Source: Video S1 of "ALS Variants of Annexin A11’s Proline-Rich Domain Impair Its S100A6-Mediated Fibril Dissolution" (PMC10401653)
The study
The authors make the recombinant proline-rich domain of human annexin A11 (A11-PRD), ALS-linked variants and truncated pieces, and test in vitro how they phase separate and aggregate, and how they interact with the calcium-binding protein S100A6.

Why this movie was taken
It is part of the basic description of A11-PRD in solution. There are no cells. Green is ATTO488 dye attached to the protein, so brighter green means more labelled protein; in the paper's labelled samples about 5 mol % of the protein carries the dye. Imaging was probably widefield fluorescence on a PEG-silane-coated slide, in HEPES buffer with calcium, at about 50 µM protein. The exact construct is not stated (probably the full-length domain, residues 2–196, without S100A6). Single panel with black side borders. A printed clock runs from 0.0 to 181.7 s. The white bar is a scale bar; its length is not given.

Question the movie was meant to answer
How do the protein-rich bodies in the solution behave over about three minutes?

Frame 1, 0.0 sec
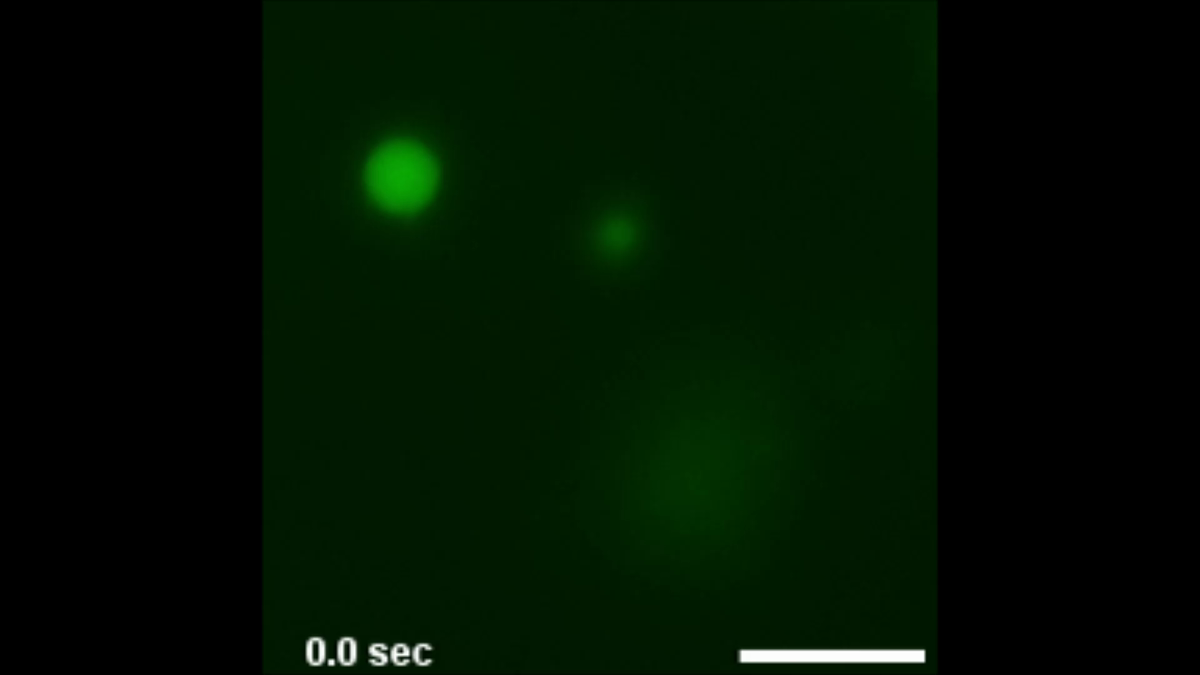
The A11-PRD solution has already separated into protein-rich bodies within a dilute phase: the sharpest body is round and evenly filled with ATTO488-labelled protein, while the surrounding buffer is nearly dark. In annexin A11, this N-terminal domain is a long, largely disordered chain rich in proline, glycine and tyrosine, attached to a folded calcium- and lipid-binding core. Work in cells shows that the full protein tethers RNA granules to lysosomes for transport; in vitro the disordered N-terminus condenses on its own and the core does not (PMC6890474). Here the purified domain probably acts alone, many weak contacts between chains, likely involving aromatic side chains, holding the dense phase together. Calcium cannot act through the missing core, but it may still matter: the isolated proline-rich domain of annexin A7 condenses more readily as calcium rises (PMC10634317).

The movie asks whether these bodies behave as liquids, which drift, meet, fuse and relax to spheres, or as gels or solid aggregates, which would stick and keep irregular outlines. The circular outline fits a droplet rounded by surface tension, but one still frame cannot show fluidity, since a hardened droplet can stay round. A smaller, softer body and a broad, faint one nearby are probably droplets at other depths, so their dimness need not mean less protein. No bodies are touching yet in this view.

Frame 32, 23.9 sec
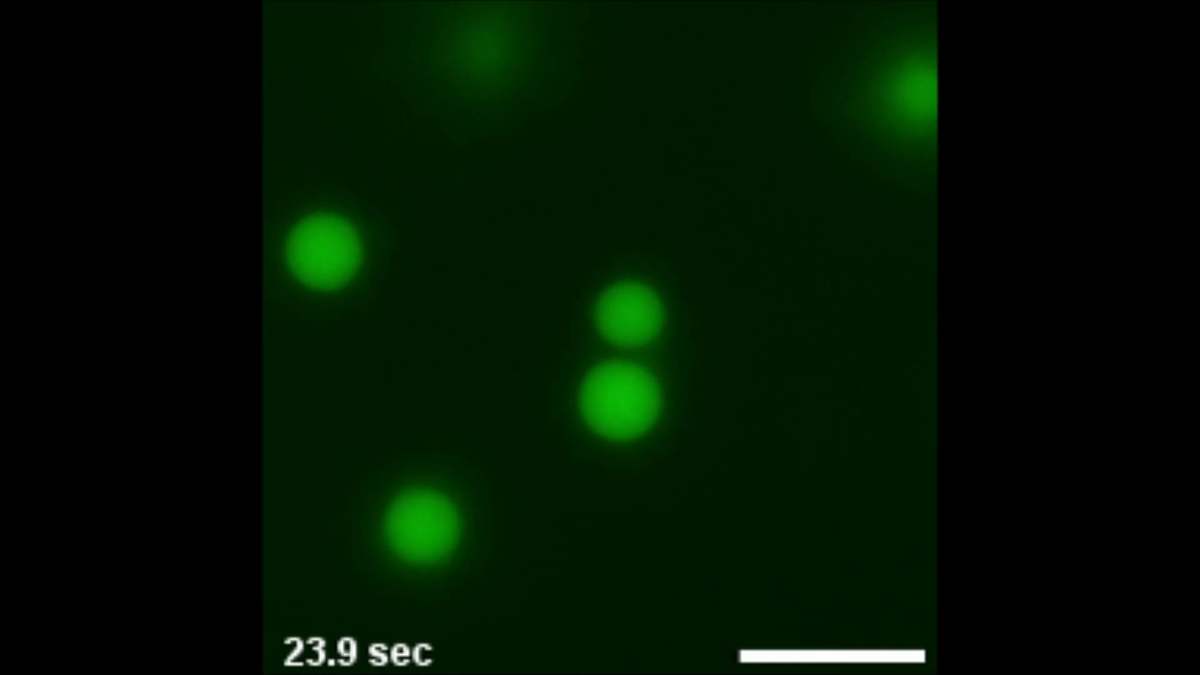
The A11-PRD droplets wander through the buffer, and two small ones have probably just fused. The first sharp droplet drifts at almost constant size while others take different paths, which fits thermal motion, perhaps with weak flow or settling, more than a shared stage shift. The broad, faint body seen earlier most likely sharpens into the larger droplet of the central pair, supporting the view that its dimness was defocus rather than low protein. More droplets appear as they enter the focal plane, so their arrival is not evidence of new condensation.

Two small bodies lie in a chain with that large droplet at about 20 s. At 21.6 s the outer one is still its old size and the inner one has blurred; by 23.1 s a single round droplet about a third wider than the outer one has replaced both. Its diameter and brightness are those of one sphere holding roughly their combined protein, and the total light of the group changes by less than a tenth, so overlap in depth or a newcomer is a poorer explanation. The merger happened partly out of focus and no neck is seen, so it stays probable. The present pair keeps a dark gap: close, but not yet joined.

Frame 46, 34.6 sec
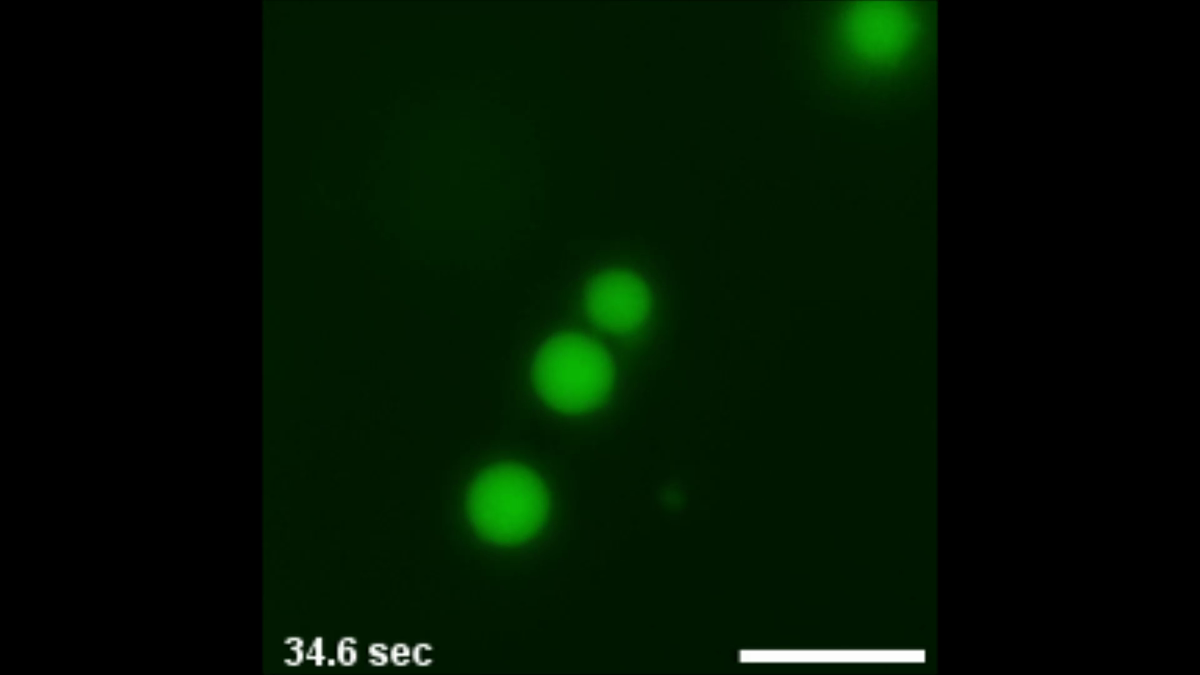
The A11-PRD droplets remain separate while they travel, and the central pair has stayed close for about 11 s without merging. The two keep a nearly constant centre spacing as the line joining them turns by roughly 25 degrees, and both stay round. They may be loosely associated, coupled through the fluid between them, or together by chance. Since the gap never closes, this does not argue against fluidity: droplets can fuse only after the buffer film between them drains and their dense phases touch.

A third large droplet moves toward the pair, while the first sharp droplet drifts out of view the other way, so the motion is not simply shared flow. Much smaller, faint bodies appear beside the pair, and at least one seems to travel farther than the large droplets. Smaller droplets do diffuse faster, though flow or settling may contribute. They are probably small or out-of-focus droplets, not visible budding from the larger ones.

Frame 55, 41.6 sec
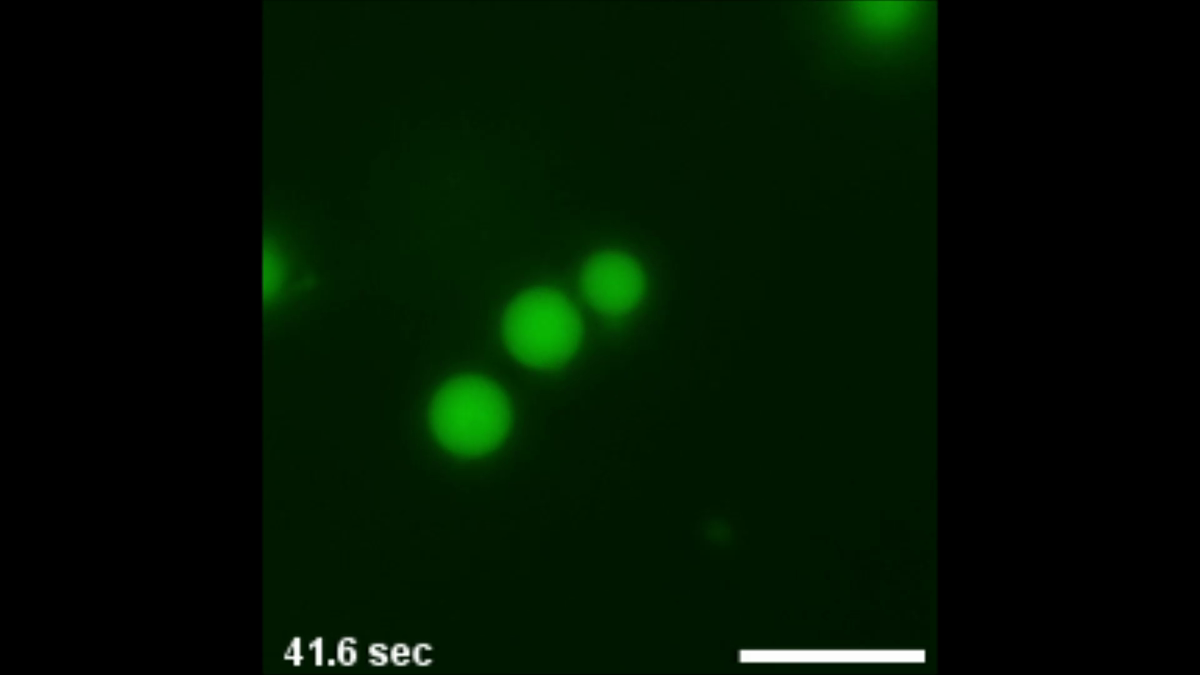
The A11-PRD droplets have another close encounter without fusing. The third large droplet blurs and dims at about 37 s, then sharpens and approaches the central pair. At 40.0 s only a narrow gap remains, but by 41.6 s the gap is wider and all three droplets are round. The simplest reading is one droplet moving out of focus and back, since it returns at nearly its original size; replacement by a similar droplet is possible.

The central pair has kept its spacing for about 18 s. Its axis wavers, then swings by roughly 20 degrees in the last two seconds. This strengthens the case for association over chance, because independent droplets should wander apart. The pair's gap may be near the resolution limit, so a thin bridge of protein, or the small faint body travelling beside the smaller droplet, could link them; that is a guess. Without visible contact between the large droplets, these encounters say nothing new about their fluidity.

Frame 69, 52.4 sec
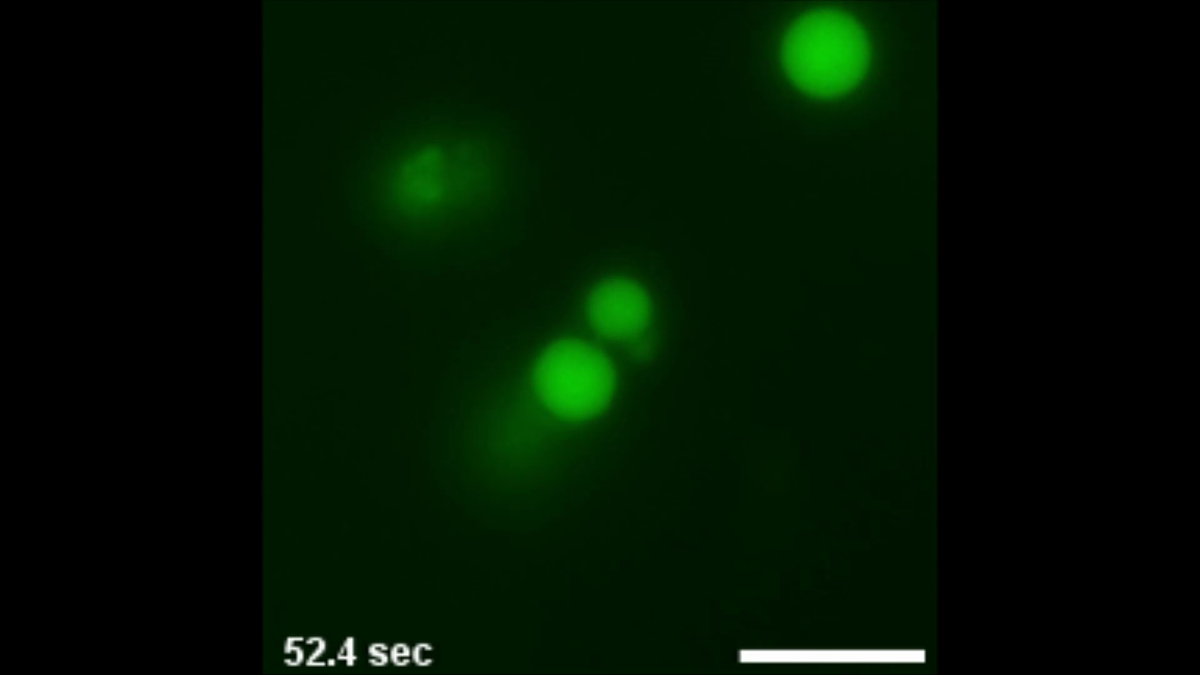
The central A11-PRD droplets now behave as one linked cluster. The pair keeps its spacing while its axis turns by about 25 degrees, and the small faint body beside the smaller droplet swings through a similar angle, holding its place relative to both. Independent droplets would not keep such an arrangement. A link is likely, perhaps through thin protein bridges or small bodies out of focus, though none is resolved. The link seems stiff, yet both droplets stay round and unmerged, so fusion is absent or slow here.

The third droplet moves away, returns, then fades into a broad blur beside the larger one, which does not grow: it has probably changed depth, not fused.

A hazy patch elsewhere sharpens into a lumpy, uneven body, probably clustered small droplets or an irregular aggregate nearing focus. It is the first hint that some protein-rich material is not a simple sphere.

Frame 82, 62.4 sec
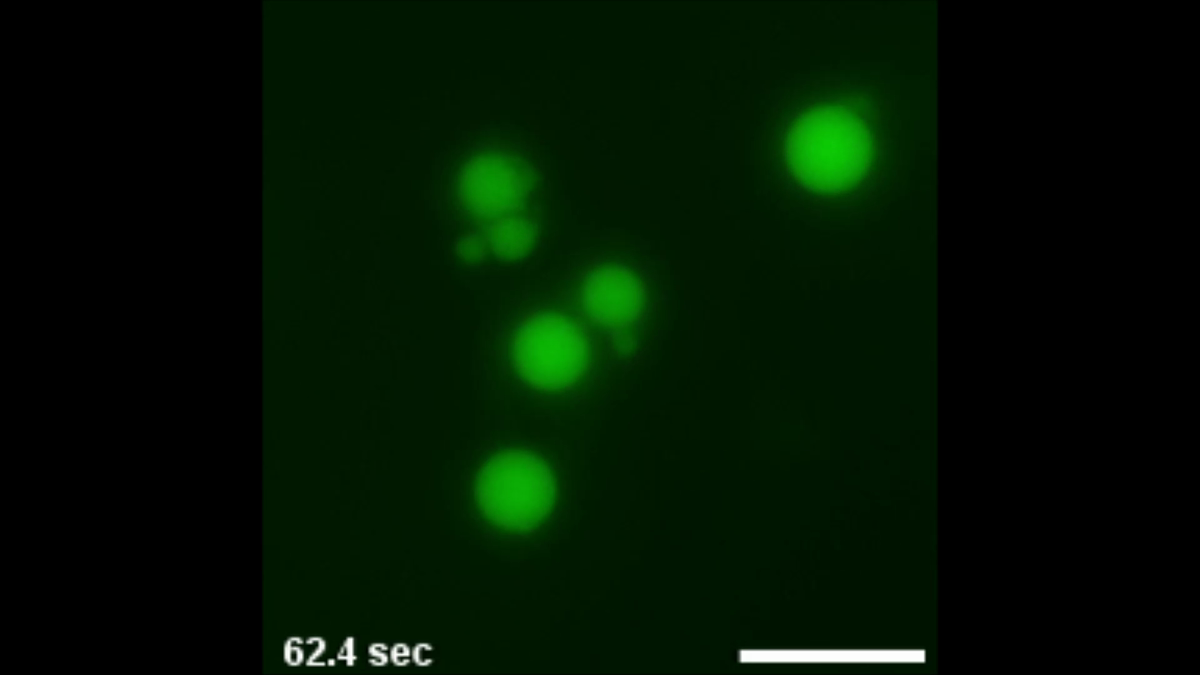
The A11-PRD droplets are clustering without coalescing. The lumpy body resolves into round droplets of unequal size that tumble together for about ten seconds, repeatedly changing depth and outline. This corrects the hint of an irregular aggregate: the body is mostly, perhaps entirely, a cluster of droplets.

The large isolated droplet also has a companion, a tiny body that stays beside its edge while swinging from below it to its far upper side. The droplet may be turning with the body attached, or the body may be sliding around it. The central pair and its small neighbour turn together again by about 15 degrees, keeping their spacing, so their link still seems stiff.

In simple liquids of low viscosity, small droplets fuse within a second or so of true contact. Here, either a buffer film or surface charge probably holds the surfaces apart, or the dense phase is too viscous or gel-like to merge; the pair's smaller member, which itself probably formed by a quick merger, favours the first. The third droplet regains its size and focus well clear of the pair, confirming that it had not fused.

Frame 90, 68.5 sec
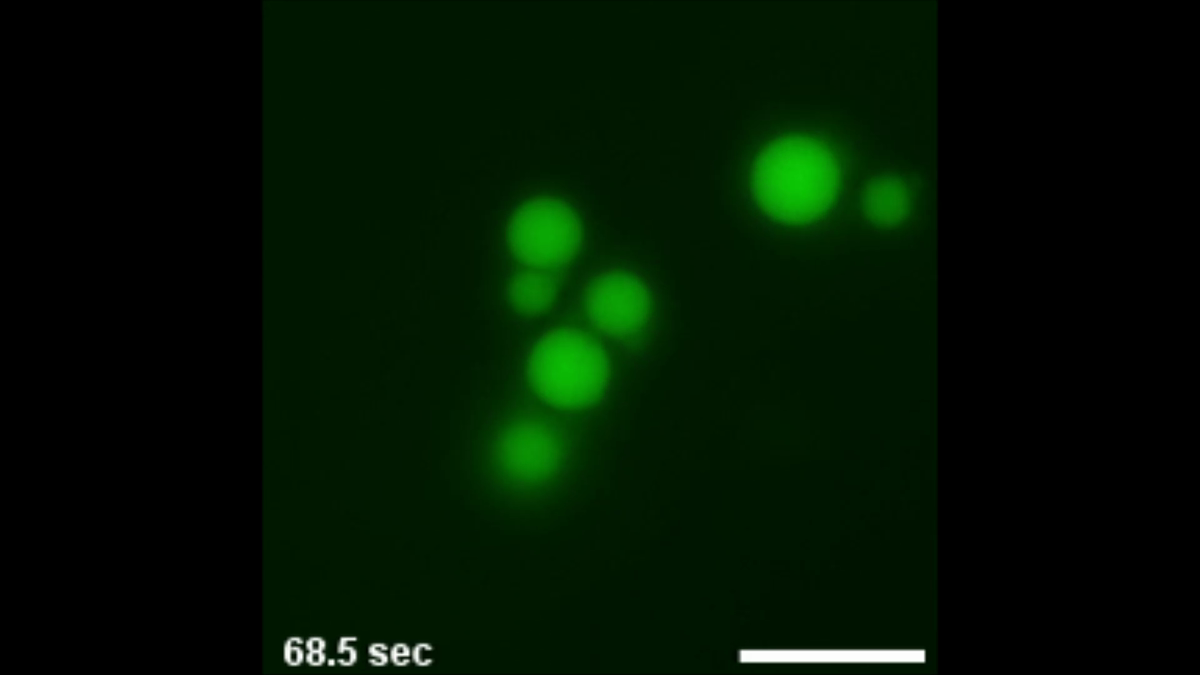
The A11-PRD droplets keep rocking and tumbling as clusters, still without a clear fusion. The axis of the central pair swings back and forth by about 15 degrees while its small neighbour swings with it, each keeping its place. Reversible rocking fits thermal rotation of a stiff, linked group better than steady flow.

The tumbling cluster drifts toward this pair but stops short of visible contact. Its two smaller droplets are still separate at 67.8 s, with one blurred; by 68.5 s one round body is seen beside the large droplet. Fusion is possible, but no neck is seen, and one droplet may simply hide the other: adding the smallest would widen its partner by only about 5%, too little to judge here.

The third droplet again nears the pair and blurs, probably passing at another depth. The isolated droplet's companion, now seemingly two tiny lobes, is lost from view as another droplet comes into focus nearby.

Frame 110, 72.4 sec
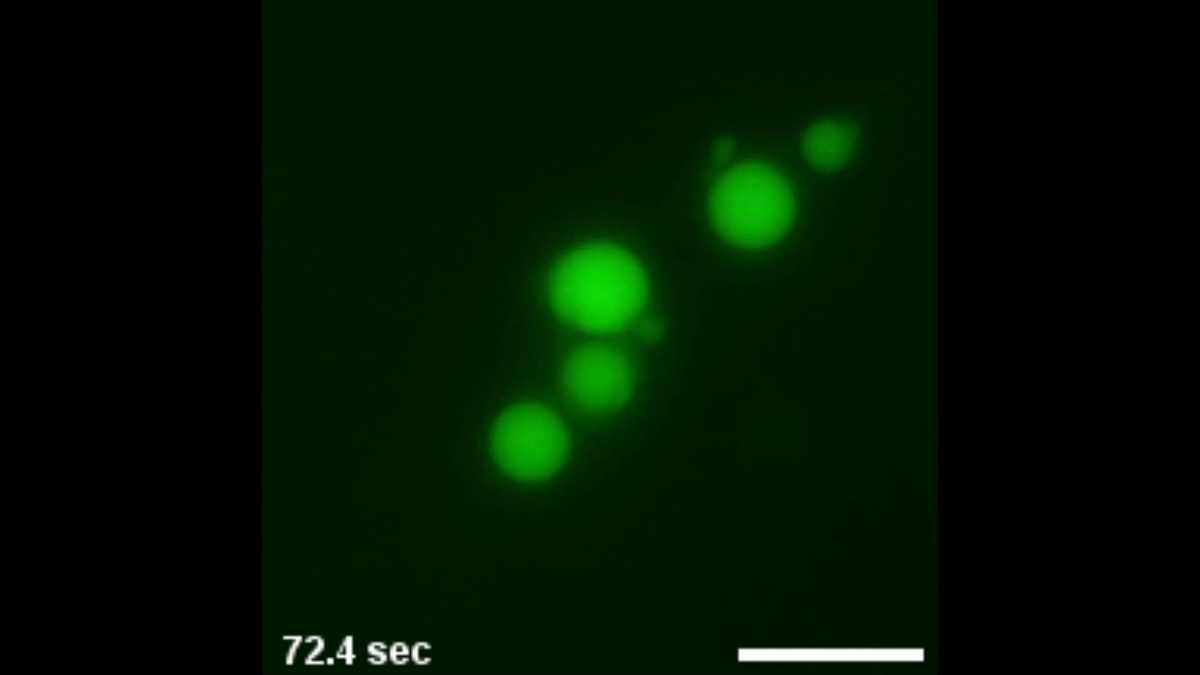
The A11-PRD droplets now coalesce, the clearest evidence so far that their dense phase is liquid. At 70.1 s the large droplet of the tumbling cluster lies just short of the central pair's smaller member; by 71.6 s one round, brighter droplet replaces both. Its diameter matches their combined volume, and the pair's small faint body remains at its edge, so overlap in depth is unlikely. Surface tension rounded the product within 1.5 s.

The cluster's small droplet, still distinct at 71.6 s, is gone by 72.4 s, leaving a larger body slightly stretched toward its former side. It is probably a second fusion caught while relaxing, though partial overlap could look similar. The extra brightness probably reflects greater thickness, not denser protein.

A dense phase too gel-like to merge now looks unlikely for these droplets; film drainage or surface repulsion better explains the long delays. The pair's larger droplet remains separate but blurs, so proximity alone still does not ensure fusion.

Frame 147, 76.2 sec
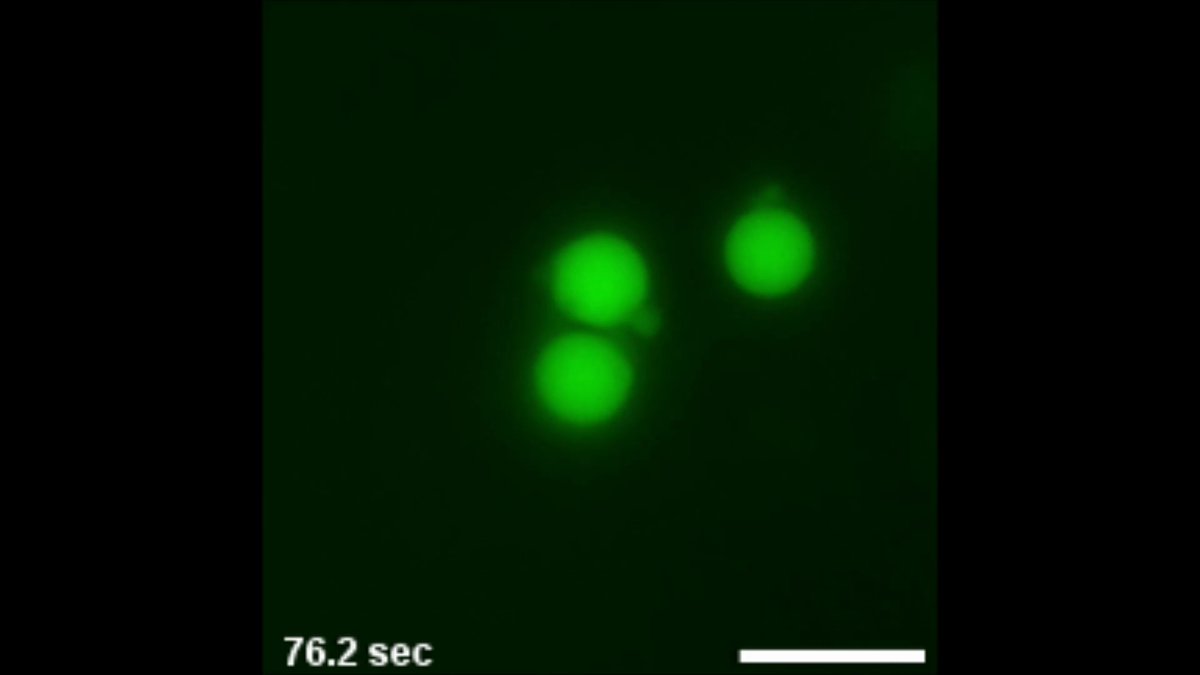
The A11-PRD droplets fuse again, and this time the merger is caught midway. The two lower droplets, probably the pair's larger member and the third droplet, are separate at 73.2 s with almost no gap. By 73.9 s they form one smooth oval stretched along the line that joined them, and by 74.7 s it is round. Its final diameter is close to that expected from their combined volume, so overlap in depth is a poor explanation. Protein chains must exchange contacts fast enough to flow while surface tension pulls the body back toward a sphere.

The earlier large product has also lost its slight stretch, supporting the second fusion inferred there. Relaxation takes about a second or less, so the slow step is probably bringing surfaces into true contact, not flow afterward. The two products now sit side by side with a narrow gap. The small body at the upper one's edge still has not merged: it may be held off by a buffer film, or be less fluid.

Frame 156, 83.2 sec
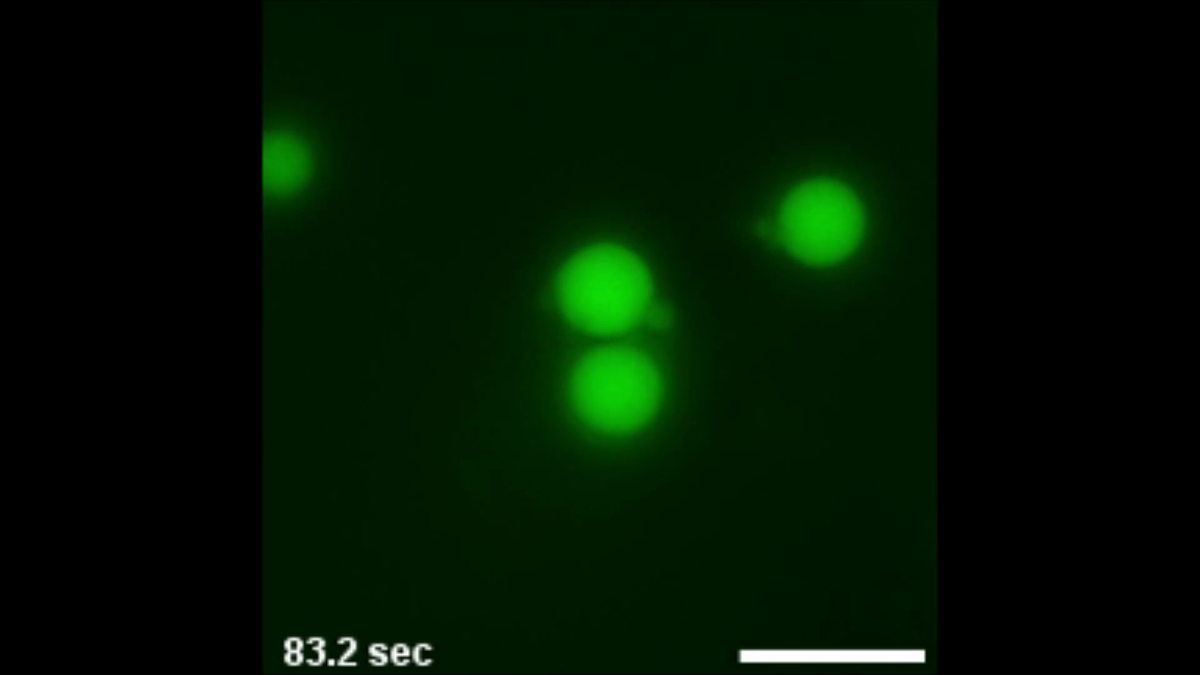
The A11-PRD droplets have paused between fusions. The two large products have sat side by side for about eight seconds, while the last merger rounded up in about one. They turn together by about 15 degrees at almost constant spacing. The small body at the upper droplet's edge, and apparently a fainter one opposite it, swing through a similar angle, so a fresh fusion product has joined a stiffly moving cluster.

This weakens the earlier guess of thin protein bridges: a liquid bridge between such fluid droplets should widen quickly and pull them into one. Weak attraction across a buffer film, or less fluid small bodies acting as spacers, now seems more likely, though neither is resolved.

The isolated droplet moves away from the pair while its tiny companion passes out of view, then reappears, ending about a quarter-turn around its edge. That fits a rolling droplet carrying an attached body, or the body sliding over its surface. Another droplet drifts into view, still separate.

